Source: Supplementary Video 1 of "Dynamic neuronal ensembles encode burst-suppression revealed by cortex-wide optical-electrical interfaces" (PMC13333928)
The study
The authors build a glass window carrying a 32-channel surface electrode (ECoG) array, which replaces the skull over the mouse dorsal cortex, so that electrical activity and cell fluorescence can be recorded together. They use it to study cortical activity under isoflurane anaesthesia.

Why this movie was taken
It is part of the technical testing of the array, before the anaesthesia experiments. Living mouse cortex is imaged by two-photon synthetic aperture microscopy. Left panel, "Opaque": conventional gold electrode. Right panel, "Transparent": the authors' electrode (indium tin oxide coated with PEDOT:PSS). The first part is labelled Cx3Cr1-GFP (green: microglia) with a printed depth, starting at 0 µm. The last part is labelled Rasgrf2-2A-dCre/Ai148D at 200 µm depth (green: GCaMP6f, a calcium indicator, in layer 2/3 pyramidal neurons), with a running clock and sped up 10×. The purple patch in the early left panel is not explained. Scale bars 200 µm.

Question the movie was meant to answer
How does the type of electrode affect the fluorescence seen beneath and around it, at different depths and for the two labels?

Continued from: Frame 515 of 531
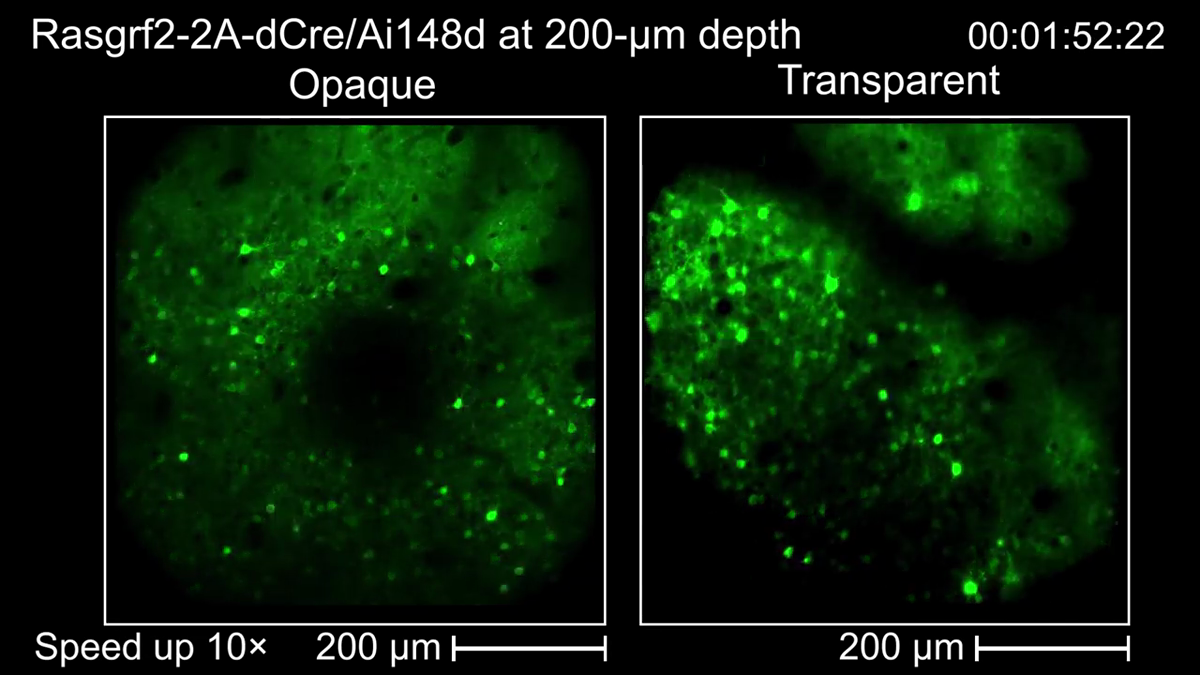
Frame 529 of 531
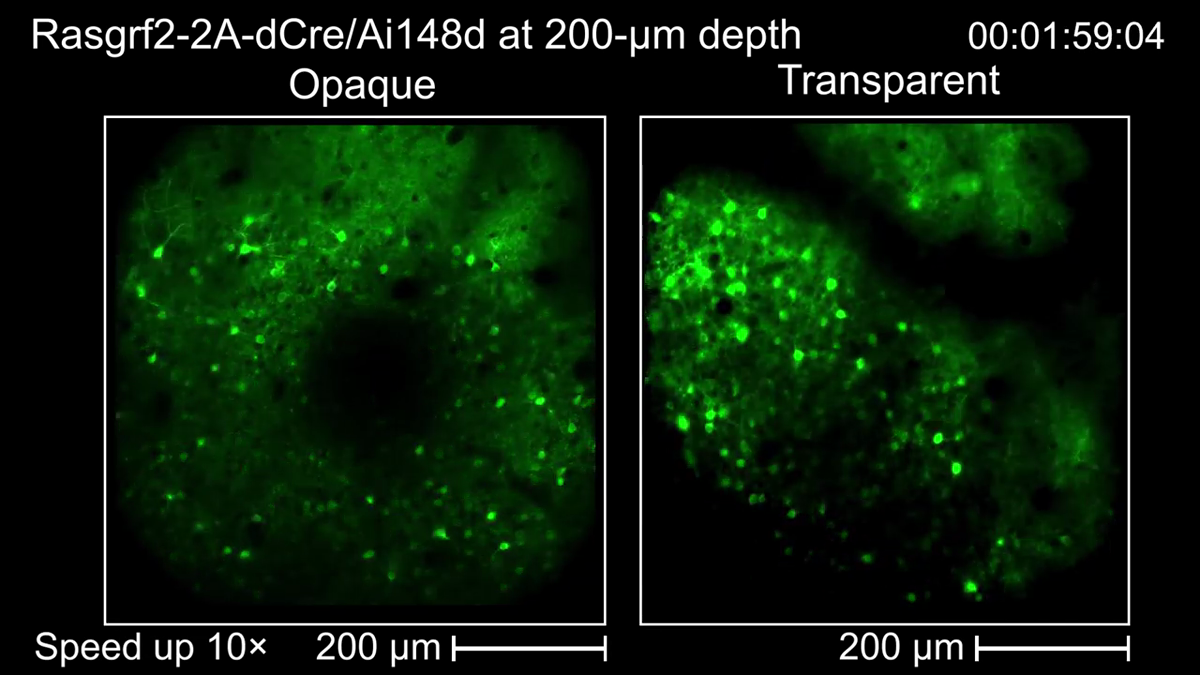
Layer 2/3 pyramidal neurons fire in a staggered sequence inside one shared rise. Under the transparent array, neuropil brightens over almost the whole field from about 113.5 to 116.6 s, strongest near 115.7 s, then falls back. Within it, the neuron bordering the vessel-shaded band, active in earlier rises too, lights thick dendrites to both sides at about 114 s and has lost them by 115 s, when two others flare. Another soma brightens near 116 s, and one beside a vessel hole at 117 s. By 119 s fewer dendrites stand out. The population is thus driven together while single neurons spike at different moments, as expected if shared input raises firing probability rather than forcing one synchronous spike.

Dendritic signal that rises and falls within about 2 s fits short spike bursts. One of the 115 s neurons loses its processes while its soma stays visible, consistent with faster dendritic clearance. Vessels and neighbours do not shift.

Across the vessel, one of the signals I called blurred sprouts visible processes from 114 s, then dims, so it is an active neuron.

Around gold, a neuron extends long bright dendrites by 119 s, yet the core shows none, again favouring blocked light.

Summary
Cortical immune cells and neurons occupy successive layers beneath the window. In the Cx3cr1-GFP descent (frames 25–117), compact or elongated cells, probably meningeal macrophages or reactive cells, give way under the transparent array to branched, tiling microglia, from one corner at about 28 µm to most of the field by 79 µm. These changes come from depth, not migration.

In Rasgrf2-2A-dCre/Ai148D cortex (frames 141–231), GCaMP6f shows layer 1 neuropil and dendrites first, then layer 2/3 pyramidal somata, from about 85 µm beside gold and mostly from 134 µm under the transparent array. The fields labelled 200 µm match the descent near 120 µm (gold) and 163 µm (transparent), so the depth scales differ.

In that recording, spiking should admit calcium and brighten GCaMP6f. After an opening glow, probably a start-up effect since both recordings dim together, individual neurons flare sparsely, often with their dendrites, and several flare repeatedly in place. Under the transparent array, neuropil also rises across most of the field, for instance at 6.5, 31, 46–49, 58–61, 75–79, 110–112 and 114–117 s. Vessels and neighbours stay in place, which favours calcium over movement.

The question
Largely answered for blocking, not for exact transmission. Gold clearly hides cells: microglia are missing beneath it from 0 to 80 µm (frames 25–117), and its neuronal shadow softens with depth yet keeps a dark core while surrounding neurons flare (frames 173–529). The transparent contact leaves microglial branches (frame 115), dendrites (frame 173) and somata (frame 231) visible where it lay, and mid-field neurons flare (frames 323–529).

The transparent contact may still cost light. Microglia at its position are about a third dimmer than their surroundings (frames 83–115), although tissue differences could contribute; the neuronal field shows no comparable disc. The panels show different tissue at different true depths, the contacts differ in size, a large vessel shades one field, and no electrode-free control appears. Microglia stop at 80 µm, so the labels cannot be compared at 200 µm.

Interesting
1. Immune cells beside gold stay rounded or clumped to 79 µm, with no clear ramified network (frames 63–115). This could mean thickened meninges or inflammation, but a different depth zero fits too. Confidence is low. Staining for Iba1, P2RY12 and CD206, with depths aligned to the pia and both contacts in each animal, would separate these.

2. Neurons under the transparent array often light soma and dendrites together, and some processes fade while somata stay visible (76–84 and 114–119 s). This fits spike bursts invading dendrites, with faster dendritic clearance. I am moderately confident about bursts, less about clearance. Faster imaging with patch recording, or a voltage indicator, would test both.

3. Neuropil under the transparent array rises nearly field-wide at irregular intervals, for about 1–4 s, while single neurons peak at different moments. Shared network input is likely, since the gold recording does not rise at the same times and the tissue does not move. Gold's own rises are weaker, never reaching half its field, perhaps because the site, depth or brain state differs. Neuropil elsewhere varies together over at least 200 µm, more so under light anaesthesia [PMC5519560]. Simultaneous ECoG, a record of anaesthesia and movement, and a calcium-insensitive fluorophore would decide.

